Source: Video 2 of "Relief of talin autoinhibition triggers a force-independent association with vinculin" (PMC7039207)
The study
The authors examine how the focal adhesion proteins talin, vinculin and paxillin associate with one another, and what part talin plays in linking integrin adhesions to the actin cytoskeleton, using mutant constructs and cells lacking talin.

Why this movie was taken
To compare cells without and with talin after integrin activation. All cells are talin1/talin2 double-null (talinKO), given 5 mM Mn2+ (activates integrins) for 1 h before imaging. Top row: GFP-paxillin (adhesion protein) + RFP-LifeAct (F-actin), no talin. Bottom row: GFP-tagged full-length talin + RFP-LifeAct, talin restored. Columns: left, GFP channel; centre, RFP-LifeAct; right, merge (GFP green, LifeAct magenta). The GFP marker therefore differs between rows. Spinning-disk confocal, 37°C, dishes coated with fibronectin; one frame every 2 min for 2 h (printed clock 0 to 120 min). Images were bleach-corrected and smoothed. Scale bar 10 µm.

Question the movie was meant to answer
After Mn2+ treatment, how do the adhesions, actin and cell edge behave over time in cells without talin compared with cells expressing talin?

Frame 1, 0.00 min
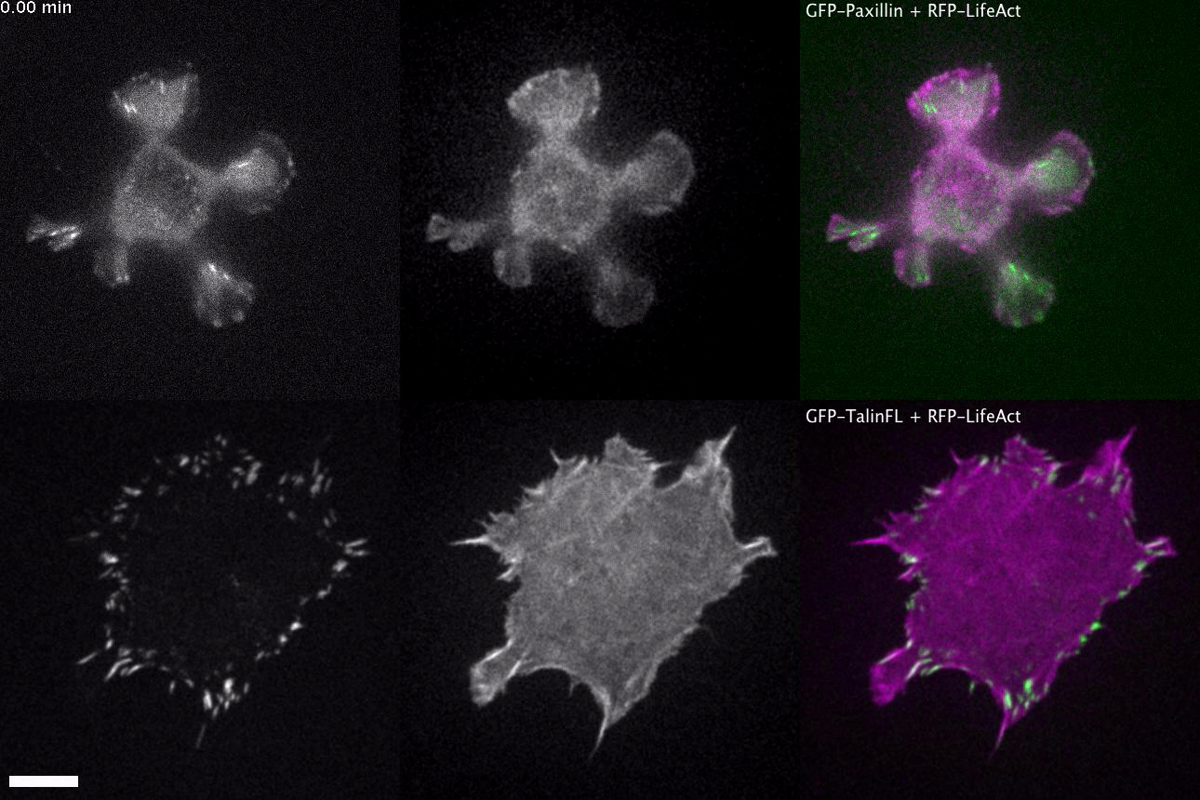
Cells hold fibronectin through integrins, and talin normally does two jobs there: its head binds the integrin tail and helps activate it, while its rod binds F-actin and recruits vinculin, so that actomyosin pull and actin flow are transmitted to the matrix. Mn2+ activates integrins from outside, bypassing much of the first job, so the comparison asks mainly what remains when the actin link through talin is missing. The bypass is incomplete: in other talin-null fibroblasts, Mn2+ only partly restored fibronectin adhesion and active integrin (PMC4749545).

After an hour in Mn2+, the talin-null cell has attached without spreading as one sheet: a compact body sends out several lobes on narrow necks. Paxillin gathers in short streaks inside and along these lobes, so adhesion complexes can assemble without talin. LifeAct outlines the lobe rims, suggesting actin polymerisation there, but no clear stress fibres run from the streaks; probably the adhesions are poorly coupled to contractile actin.

The cell with talin restored is broadly spread. Talin sits in many elongated adhesions around the periphery, where LifeAct marks spikes and bundles, and the edge curves inward between anchored points, as expected for a cortex under tension. Because GFP reports paxillin in one cell and talin in the other, adhesion position and lifetime can be compared, but not brightness. A single frame cannot yet show which adhesions or edges are stable.

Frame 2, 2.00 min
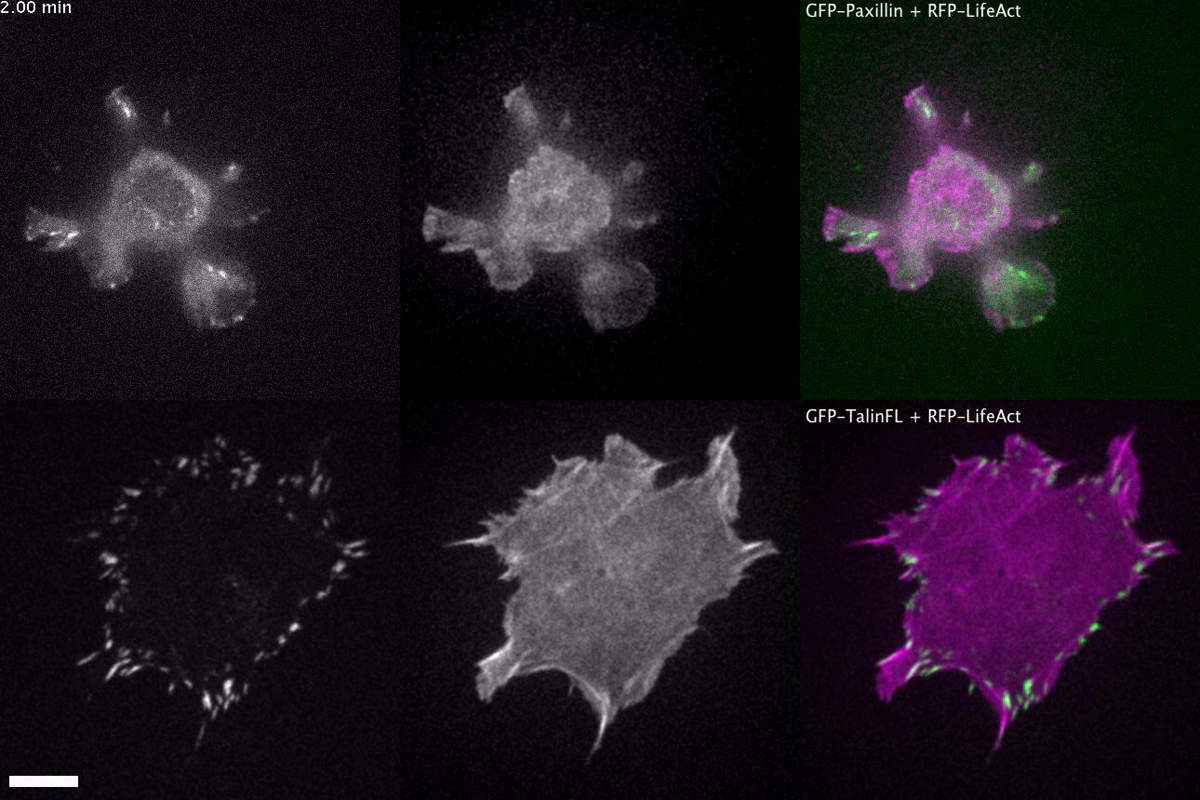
Without talin, the cell cannot keep what it has spread: within one 2 min interval the two largest lobes collapse, while others persist or grow. The lobe that reached roughly 12 µm from the body on one side is reduced to small patches still containing LifeAct and some paxillin, and the upper lobe shrinks to a narrow strip around paxillin streaks that have hardly moved. Mn2+-activated integrins therefore probably still grip fibronectin locally, while the surrounding cortex pulls away or simply loses support. The patches look separate from the body, but thin or out-of-plane tethers could still join them. At the same time the other lobes broaden with LifeAct along their rims, so protrusion continues without talin; what fails is stabilisation.

With talin restored, almost every peripheral adhesion keeps its place, and the edge changes only modestly, with small protrusions widening beside anchored spikes. This fits talin coupling adhesions to actin so that they bear load, though two frames cannot show force directly.

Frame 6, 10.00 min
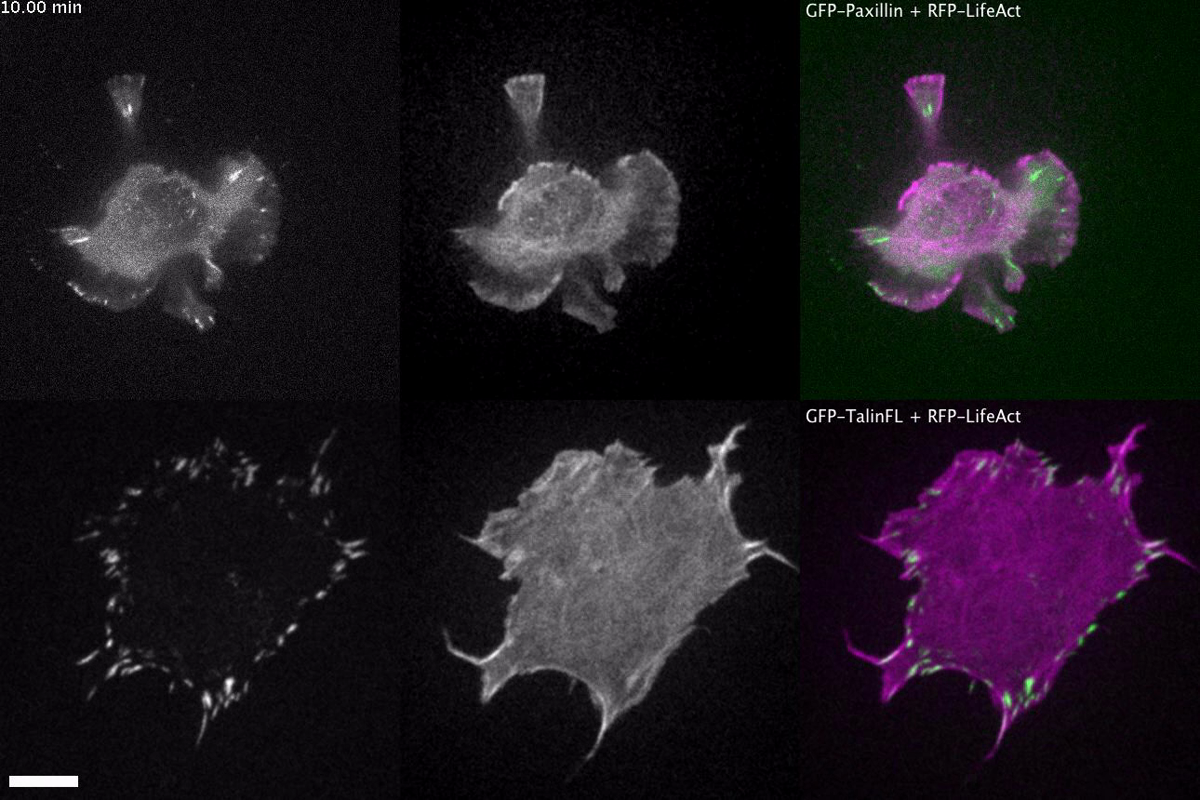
Without talin, the cell cycles between spreading and collapse. Over about 4 to 6 min, actin-rich lamellae fan out: two neighbouring lobes merge into a broad crescent, and a new fan on the opposite flank engulfs a patch that had looked isolated, so that patch was still attached or was recaptured. LifeAct-rich rims and small paxillin dots along them suggest Arp2/3-type protrusion with new adhesions forming at the edge. Then, within a single 2 min interval, much of the crescent is lost down to a spike holding one paxillin streak, and part of the fan withdraws the same way. Faint paxillin specks remain at the abandoned edge. Integrin grip is therefore probably outlasting its link to actin, though local membrane tension or contractility could also trigger the collapse.

With talin, most adhesions stay in place. Between them the edge retracts into deeper arcs and webbed corners narrow to LifeAct-rich spikes, as expected if talin-anchored points resist inward pull.

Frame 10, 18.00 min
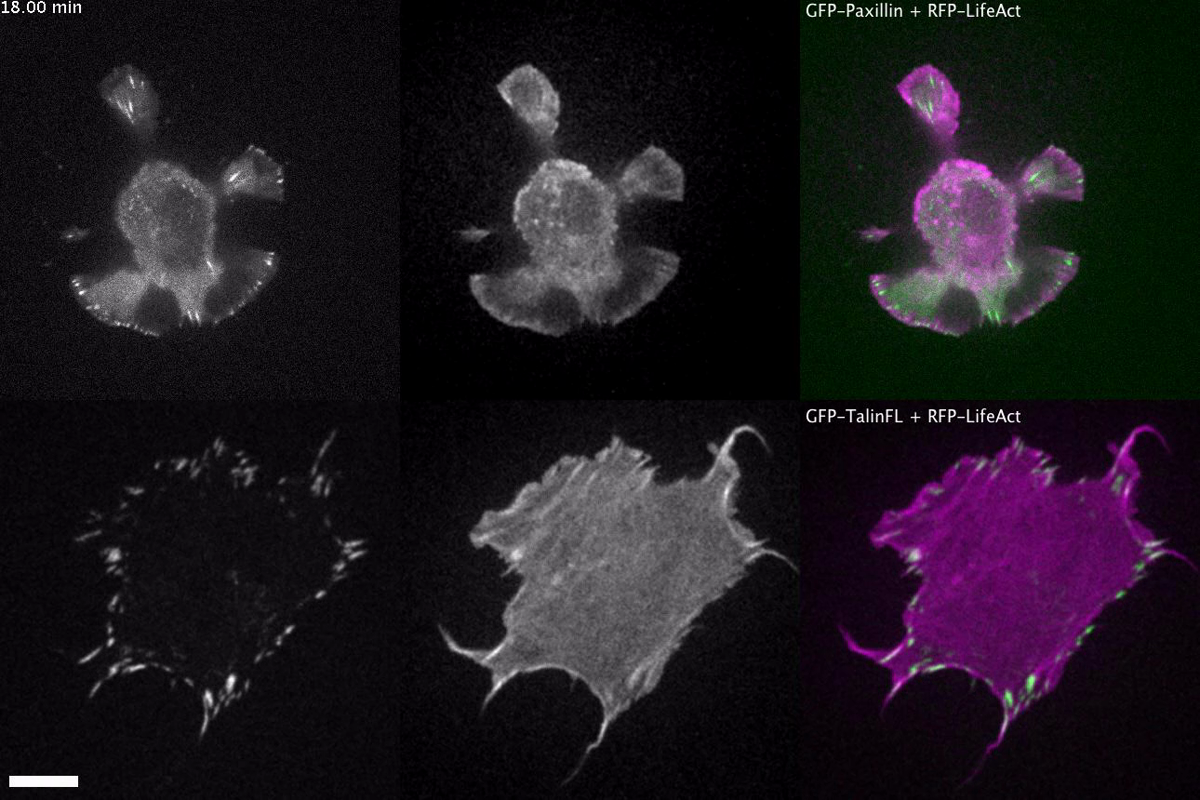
Without talin, the cell still builds broad lamellae but loses them within minutes. The flank fan grows into one large crescent by 14 min; by 16 min its middle is gone, leaving a small lobe around a paxillin streak that has barely moved and a lower part that fuses with neighbouring lobes into a wide skirt. By 18 min the skirt's centre has withdrawn to its paxillin streaks, which now lie at the edge. Adhesions thus seem to set where collapse stops, probably because Mn2+-activated integrins pin membrane locally without supporting the sheet between them. The opposite lobe also retracts to a paxillin-holding patch; a thin LifeAct tether at 14 min favours a stretched connection over severance. The central body becomes more compact, consistent with contractility or lost spreading support.

With talin, adhesions again largely hold. One LifeAct spike curls beyond its talin streaks, so its tip is probably unanchored, while faint parallel actin bundles suggest tension across the cell.

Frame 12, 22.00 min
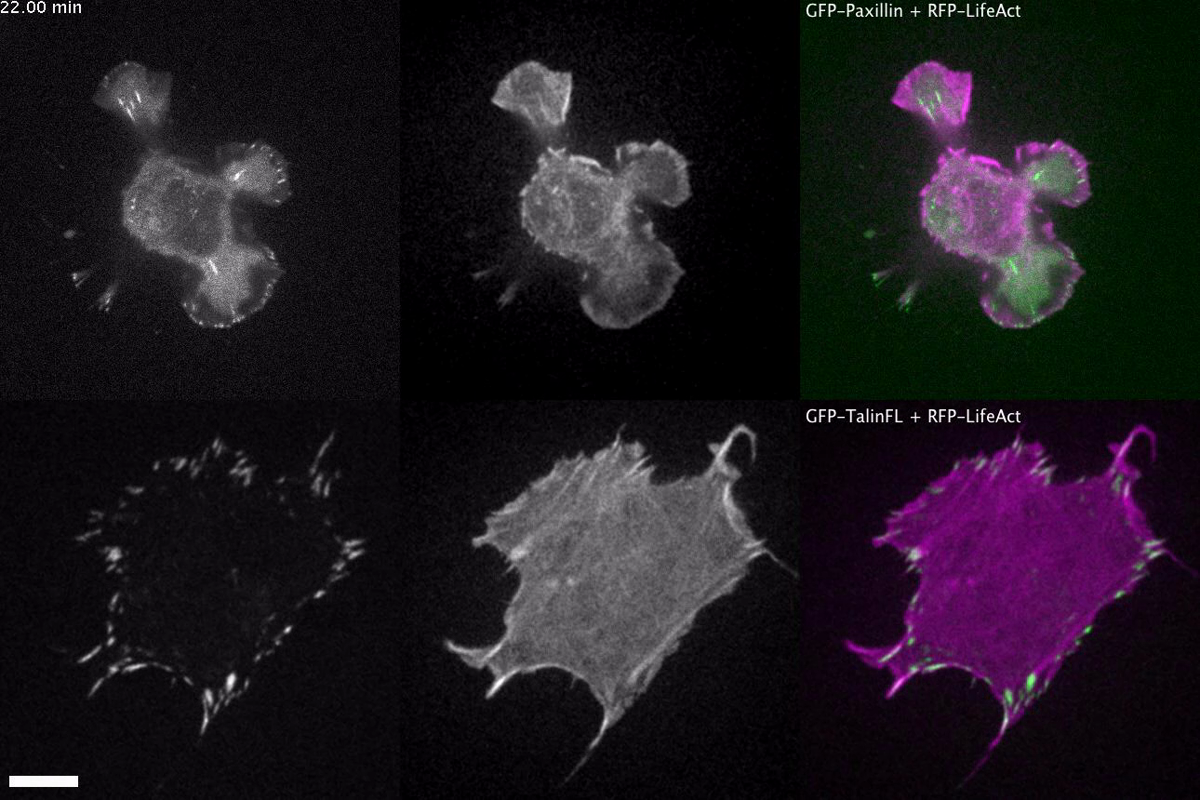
Without talin, adhesions outlast the sheet they formed under. One wing of the skirt first pinches into a separate-looking lobe by 20 min, then collapses within the next 2 min. It leaves paxillin streaks at its former margin, with faint LifeAct tails pointing back toward the body, like retraction fibres. The older flank patch keeps a paxillin speck while its LifeAct largely fades. Mn2+-activated integrins therefore probably still hold fibronectin after actin has let go, although torn-off membrane could also leave such remnants. This qualifies my earlier idea that adhesions set where collapse stops: here the cortex withdrew past them.

The other wing rounds into a broad lobe ringed with small paxillin dots, around a streak that has stayed put, so protrusion and new adhesion assembly continue. A LifeAct-rich tether appears at 20 min between the upper lobe and the body, supporting a physical connection there.

With talin, adhesions hold while the edge between them becomes more serrated, consistent with anchored tension. One LifeAct-rich spike tip shortens and another stays curled beyond the talin streaks; these tips carry no talin adhesion, so their movements report a free end rather than tension across the cell.

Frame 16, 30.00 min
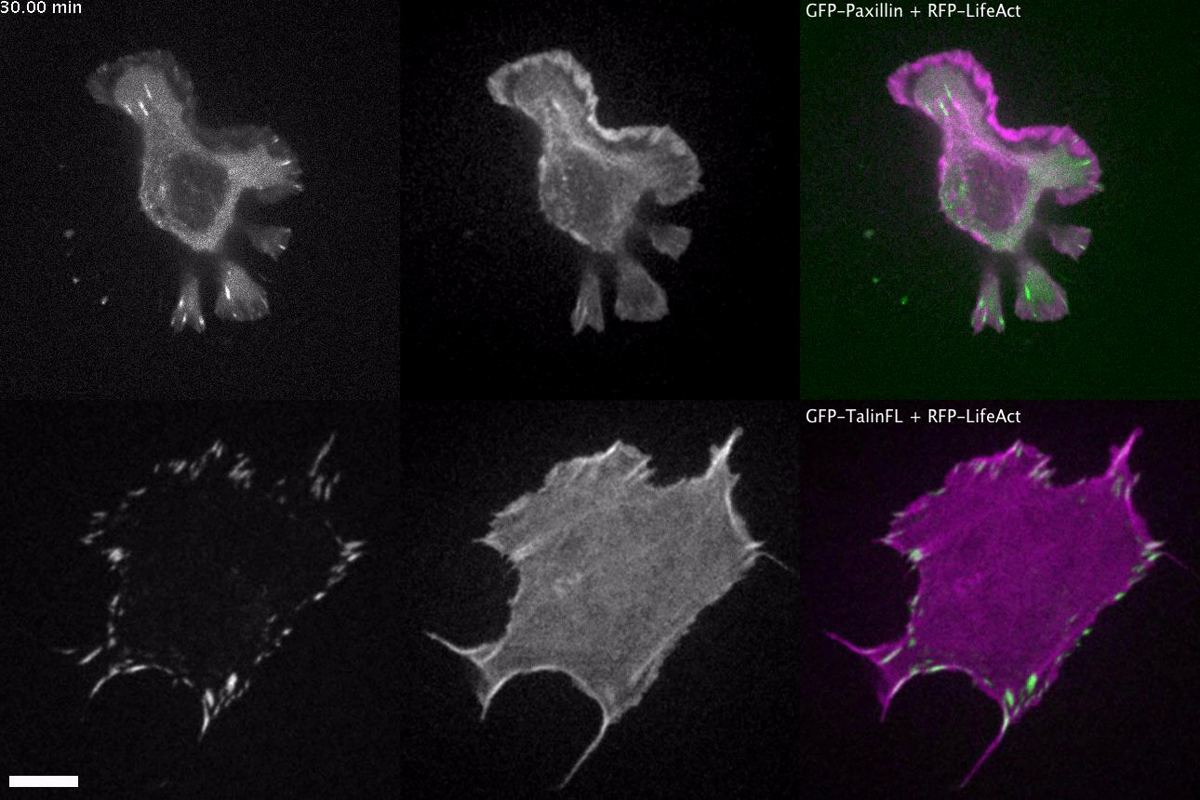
Without talin, the cell rebuilds its sheet where a neck survives and loses it elsewhere. By 26 min a lamella bridges the gap between the flank and lower lobes into a crescent, while the lower lobe splits into two necked fans. By 28 min the crescent has broken into separate lobes, leaving paxillin at their outer margins. Meanwhile the upper lobe's neck widens around nearly stationary paxillin streaks, and by 30 min one LifeAct-rich rim runs from it to the flank lobe. Actin assembly can therefore refill a narrow connection, which makes it likely, though not proven, that this lobe was never fully severed. The newest remnants lose their LifeAct tails by 24 min, yet their paxillin specks stay nearby, so adhesion components can outlast most of their actin. The older flank speck keeps a weak LifeAct signal as well, which a detached membrane fragment with some trapped actin would explain.

With talin, adhesions largely hold, and the concave lower edge does not move: its apex stays within about 0.5 µm while talin and LifeAct line it together and the spikes at its two ends persist. Tension balanced by anchored ends would hold such an arc, and so would adhesions along the arc itself. The curled spike straightens, re-curls and straightens again, as a free tip would.

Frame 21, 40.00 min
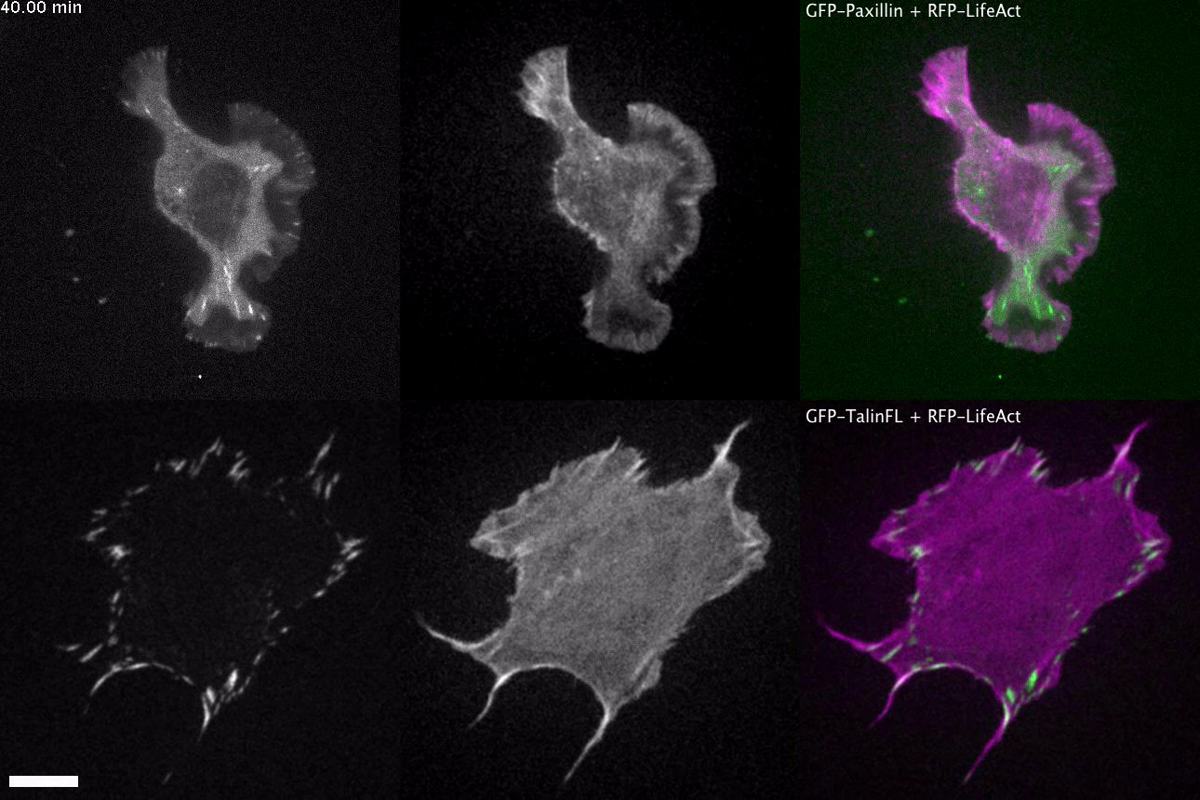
Without talin, the cell keeps replacing lost sheet but holds little of it for long. The small flank lobe is absorbed into a crescent by 34 min. The crescent splits at a cleft that deepens by 38 min, and is whole again by 40 min. The two lower lobes fuse by 36 min, when many of their paxillin streaks overlap LifeAct. A LifeAct-rimmed lamella then advances beyond these streaks, with small paxillin dots at its edge. By 40 min the streaks converge on the neck, but they overlap LifeAct no more than the fan as a whole does, so the adhesions outlast their actin partner; their arrangement may record weak residual pull or simply the lobe's shape. The upper lobe partly collapses at 34 min and becomes a long-necked fan, with its earlier streaks largely faded, so paxillin adhesions can also disassemble. The older remnant specks still have not moved.

With talin, protrusion fills the concave edge between two anchored corners from 32 min, but by 40 min it has withdrawn along most of that edge and survives only beside one corner. Elsewhere a webbed corner thins to a spike. Talin adhesions barely move, so the restored cell also loses lamella; what it keeps is the anchored outline around which the edge is remodelled, probably because these sites resist actin flow and pull.

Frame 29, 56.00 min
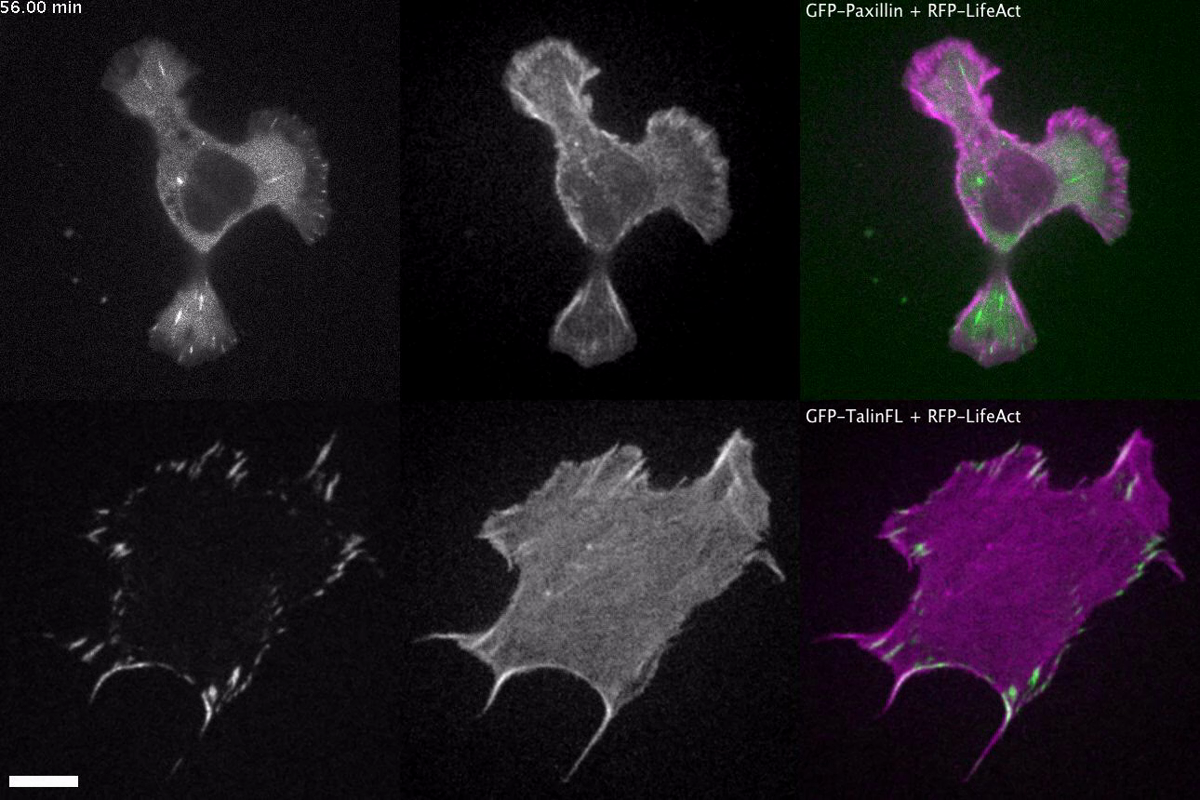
Without talin, the cell resolves into a compact body and three necked fans, more gradually than in its earlier collapses. The flank crescent holds until about 48 min, then its base narrows as its lower part draws away from the body. The lower lobe shrinks and its neck thins almost to nothing, yet from 50 to 56 min the fan widens again. Its LifeAct-rich straight sides and the body's smooth concave margins suggest cortical tension, so contractility remains likely without talin. At 54–56 min most paxillin streaks lie inside the fan rather than along these LifeAct-rich sides. The fan has shifted sideways by about 5 µm, so its streaks probably turned over rather than being the original set. The upper lobe broadens and gains streaks, while the older remnant specks stay put.

With talin, the spike curls again at 46–48 min. The lamella left beside the neighbouring corner narrows to a pointed wing, opening a cleft between it and the spike at 44–48 min; protrusion then refills the whole edge between them by 50–54 min. Through this collapse and regrowth the talin adhesions at both ends barely move, so remodelling remains confined to the edge around a persistent set of anchors.

